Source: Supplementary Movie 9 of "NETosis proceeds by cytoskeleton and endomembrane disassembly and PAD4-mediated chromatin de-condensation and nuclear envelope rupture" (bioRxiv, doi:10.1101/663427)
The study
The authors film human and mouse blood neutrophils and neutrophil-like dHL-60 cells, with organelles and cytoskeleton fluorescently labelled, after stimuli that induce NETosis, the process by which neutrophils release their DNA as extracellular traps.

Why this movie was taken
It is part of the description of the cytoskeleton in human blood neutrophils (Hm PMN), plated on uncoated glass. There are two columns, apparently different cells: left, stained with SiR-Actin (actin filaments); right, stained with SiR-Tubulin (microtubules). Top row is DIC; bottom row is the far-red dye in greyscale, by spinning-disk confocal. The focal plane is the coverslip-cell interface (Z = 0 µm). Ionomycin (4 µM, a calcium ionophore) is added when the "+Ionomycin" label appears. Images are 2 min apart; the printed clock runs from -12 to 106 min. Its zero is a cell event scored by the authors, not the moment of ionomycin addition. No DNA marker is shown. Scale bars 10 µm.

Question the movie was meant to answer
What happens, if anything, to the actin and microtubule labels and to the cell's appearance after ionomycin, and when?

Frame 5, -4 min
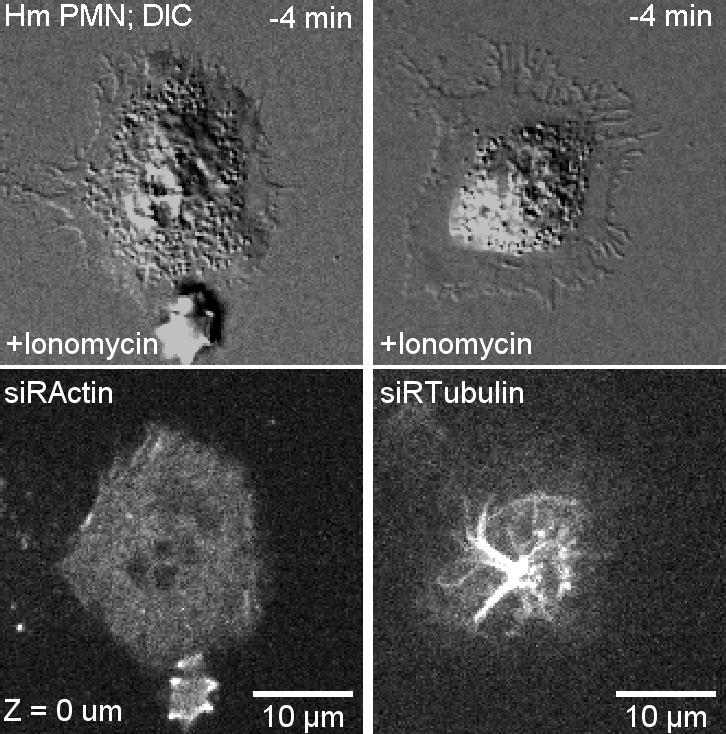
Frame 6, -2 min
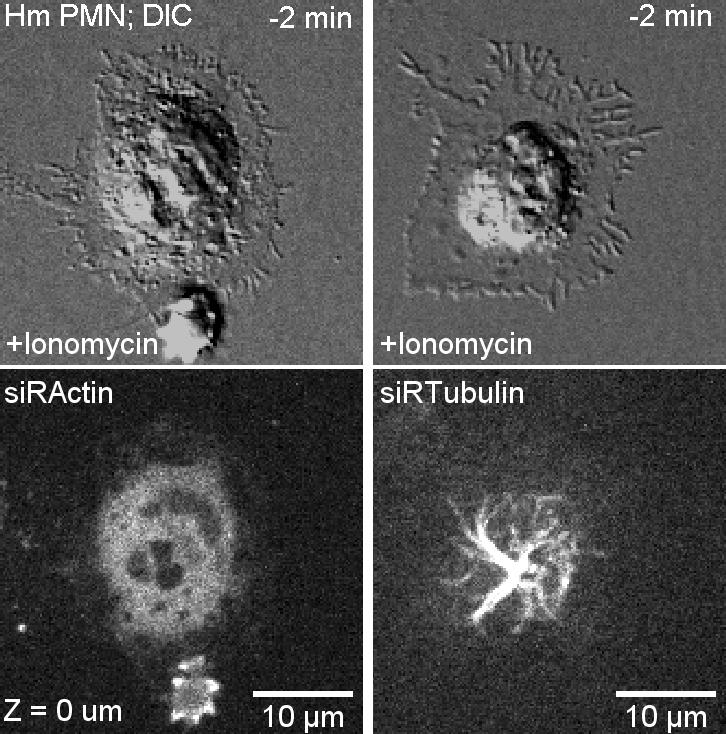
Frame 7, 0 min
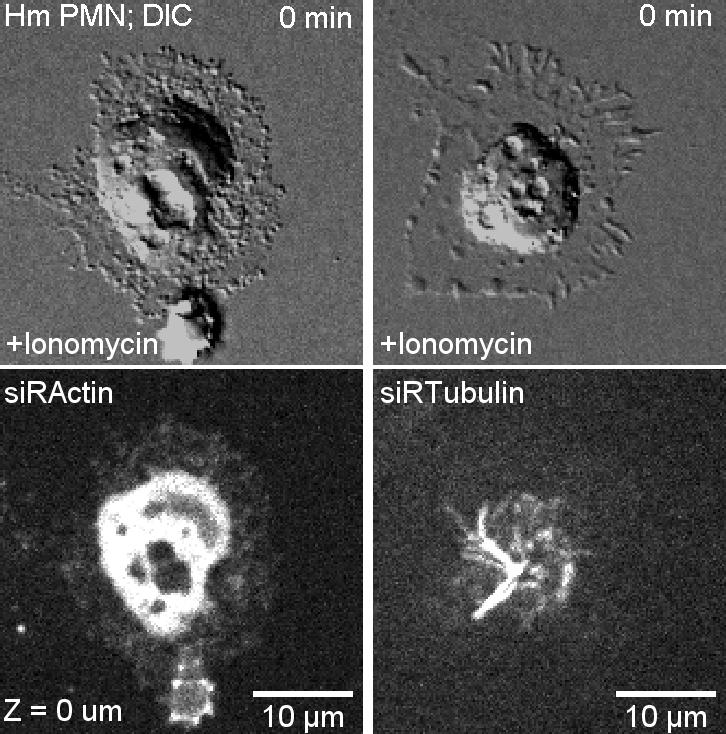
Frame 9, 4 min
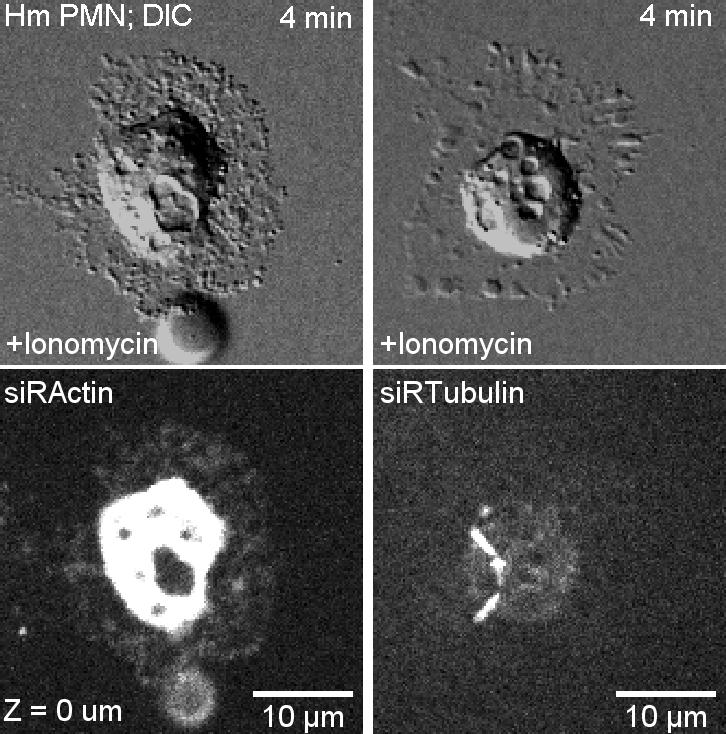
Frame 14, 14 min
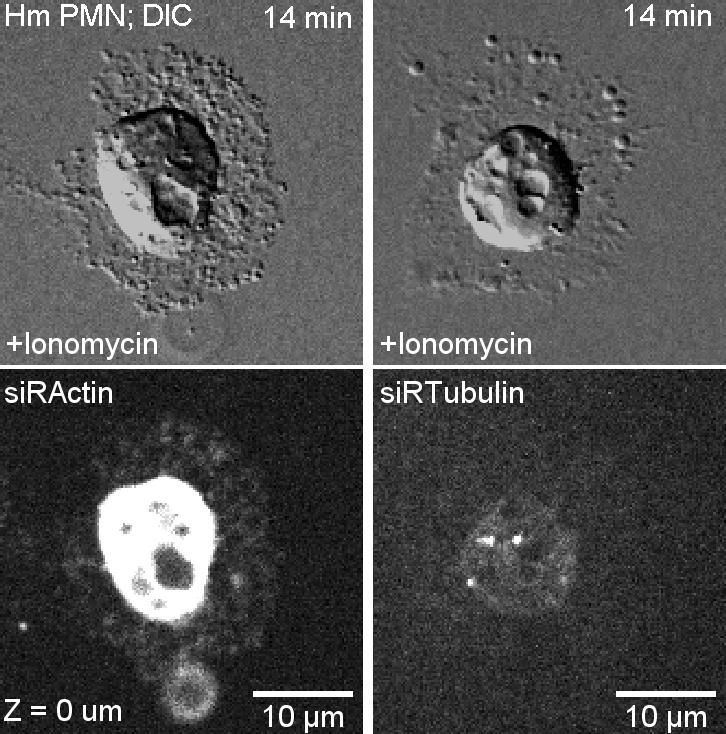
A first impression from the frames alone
Distal pieces of microtubule arms outlast the parts next to the centrosome. Seen: at 0 min thick arms still meet at the bright focus, while curved microtubules on the opposite side have become short separate pieces. By 4 min the lower rod is a distal remnant separated by a gap from the centrosome, and by 8-10 min remaining pieces are isolated. Established: ordinary depolymerisation from plus ends would shorten arms toward the centrosome. Inference: the pattern fits severing or release near the centrosome followed by loss from the minus end, by calcium-sensitive proteases, severing enzymes or contractile breakage. SiR-Tubulin's taxane-derived ligand could stabilise the remaining pieces.

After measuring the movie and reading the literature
Microtubule pieces outlast their links to the centrosome
In the two ionomycin-treated neutrophil-like cells where it could be followed, some microtubule bundles lost the stretch nearer the centrosome before their outer part, which the paper's account of shrinkage inward from outer tips does not describe.

What cannot be tested comes first: the movies have one optical plane, no microtubule end marker and steps of 1-2 min, so neither polarity nor cause is shown.

Microtubules in a neutrophil radiate from a centrosome. If they shrank only from their outer, plus ends, each would stay tied to the centrosome until it vanished. The source paper says disassembly runs 'from the free plus ends inwards to the MTOC'.

In 2 of 2 cells that could be followed, some bundles behave otherwise. In the human neutrophil of Movie 9 the lower arm is unbroken at 0 min. At +2 min it thins near the centrosome, which has moved away. At +4 min signal falls to cell background (83) about 2.5 µm from the hub, while the outer rod stays near saturation. Hub and rod are separate at every threshold from 90 to 180 between +4 and +12 min. The rod shortens from 3.3 to 1.1 µm by +10 min, its inner end receding more than its tip moves. In the dHL60 cell of Movie 8, labelled with ensconsin-eGFP rather than a taxane dye, an arm continuous at +3 min has lost its inner part at +4 min (157/152/169, background 145), with its outer part at 240. A knockout mouse still, fig S4G, looks similar.

Several measurements count against a simple story. The human rod dims along its whole length as well as shortening, and its inner end did not recede in every step. DIC sharpness falls from 51 to 37 as the gap forms, so rounding could lift a stretch out of focus, though sharpness is unchanged during the dHL60 event. The upper human arm loses its tip before splitting. The dHL60 arm also lost its tip, other arms of that cell shorten while attached, and the hub lasts longest. The paper's description therefore fits part of both arrays. Mouse cells in Movie 10 are too fast to judge.

The observation stands; detachment is probably real (about 70%). The interpretation is partly supported: inner-end shortening rests on one rod. Severing, proteolysis and contractile breakage are untested, and staggered bundles remain a serious rival. Centrosome displacement fits mechanical breakage without testing it.

The pieces are visible in figs 3C and 3D but not remarked on, and only the end of disassembly was scored. The published version could not be opened. Of papers opened, PMC10418979 says only that microtubules disassemble early. Release near nucleation sites is known elsewhere (openings only), so this is a new case of a known kind: a modest correction to a stated direction, needing fast z-stacks with end markers.

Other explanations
1. The missing stretch arches out of the optical section: about 20-25% in the human cell. For: single plane Z = 0, the soma rounds and DIC sharpness falls 51 to 37 while the gap forms. Against: both ends stay in focus, the stretch never returns, and in dHL60 DIC sharpness is unchanged across the event (22.4, 23.4).
2. Staggered bundles: outer microtubules never anchored at the hub are exposed as inner ones shrink from plus ends. About 25%, overlapping with 1. Gives detached pieces without a break; saturation hides bundle structure, and the dimming along the rod fits it. Against: a thin continuous dHL60 arm lost its inner part in 1 min, though it may be several microtubules.
3. Stabilisation by the SiR-Tubulin taxane ligand makes the pieces: about 10% as sole cause, because ensconsin-eGFP also shows them. It may explain persistence of about 8-10 min in the human cell against about 1-2 min in dHL60; ensconsin can also stabilise microtubules (established knowledge).
4. Pure plus-end shrinkage of single attached microtubules: under 10% for the lower arm, but it fits the dHL60 right-hand arms and the tip loss of the upper arm.
5. Bleaching, drift, display scaling or compression: under 3%.

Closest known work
Nearest paper opened: the source preprint 10.1101/663427 (passages). Same cells; it reports MT disassembly and its timing, and says plus-end inward. What is left as new: in 2 of 2 cells followed, some outer pieces outlast inner stretches, so direction is mixed. Its published version PMC7132277 could not be opened, so that version is unchecked.
- PMC10418979, stages of NETosis (opened): microtubules are disassembled early, citing others; no direction or fragments in the passages found.
- PMC7502743, reply by the same group (opened): no match for microtubules.
- PMC8253823, release and capture of microtubules from a centrosome in fly salivary gland (opening only): same kind of release; developmental.
- PMC8211667, katanin releases daughter microtubules at plant nucleation sites (opening only): severing near nucleation sites, different system.
- PMC10450741, KIF2A minus-end depolymerase (opening only): minus-end loss in vitro.
- PMC6139659: not available.
From memory, not opened: classical work on microtubule breakage by actomyosin or bending and on minus-end shrinkage after release. This makes it a known kind of behaviour.

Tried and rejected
Movie 16 was opened hoping for the tubulin cell of fig S4G; it carries DNA and DIC only. Movie 12 (tubulin-mEmerald, with or without taxol) shows no resolved radial array in the frames viewed, so it is no control. Movie 10's two mouse tubulin cells go from full array to dots in one step, so direction cannot be read. Pre-ionomycin frames 1-3 show attached arms, a weak negative control of 3 frames. No unstimulated long control with a tubulin label was found. Profile values before +2 min are clipped and were not used to time the start. The first segmentation script failed after the scale-bar check and was rerun. dHL60 profiles use a local maximum, which biases background upward, so the gap there is stated relative to background and not as zero. Nothing here tests calpain, myosin II or severing enzymes.

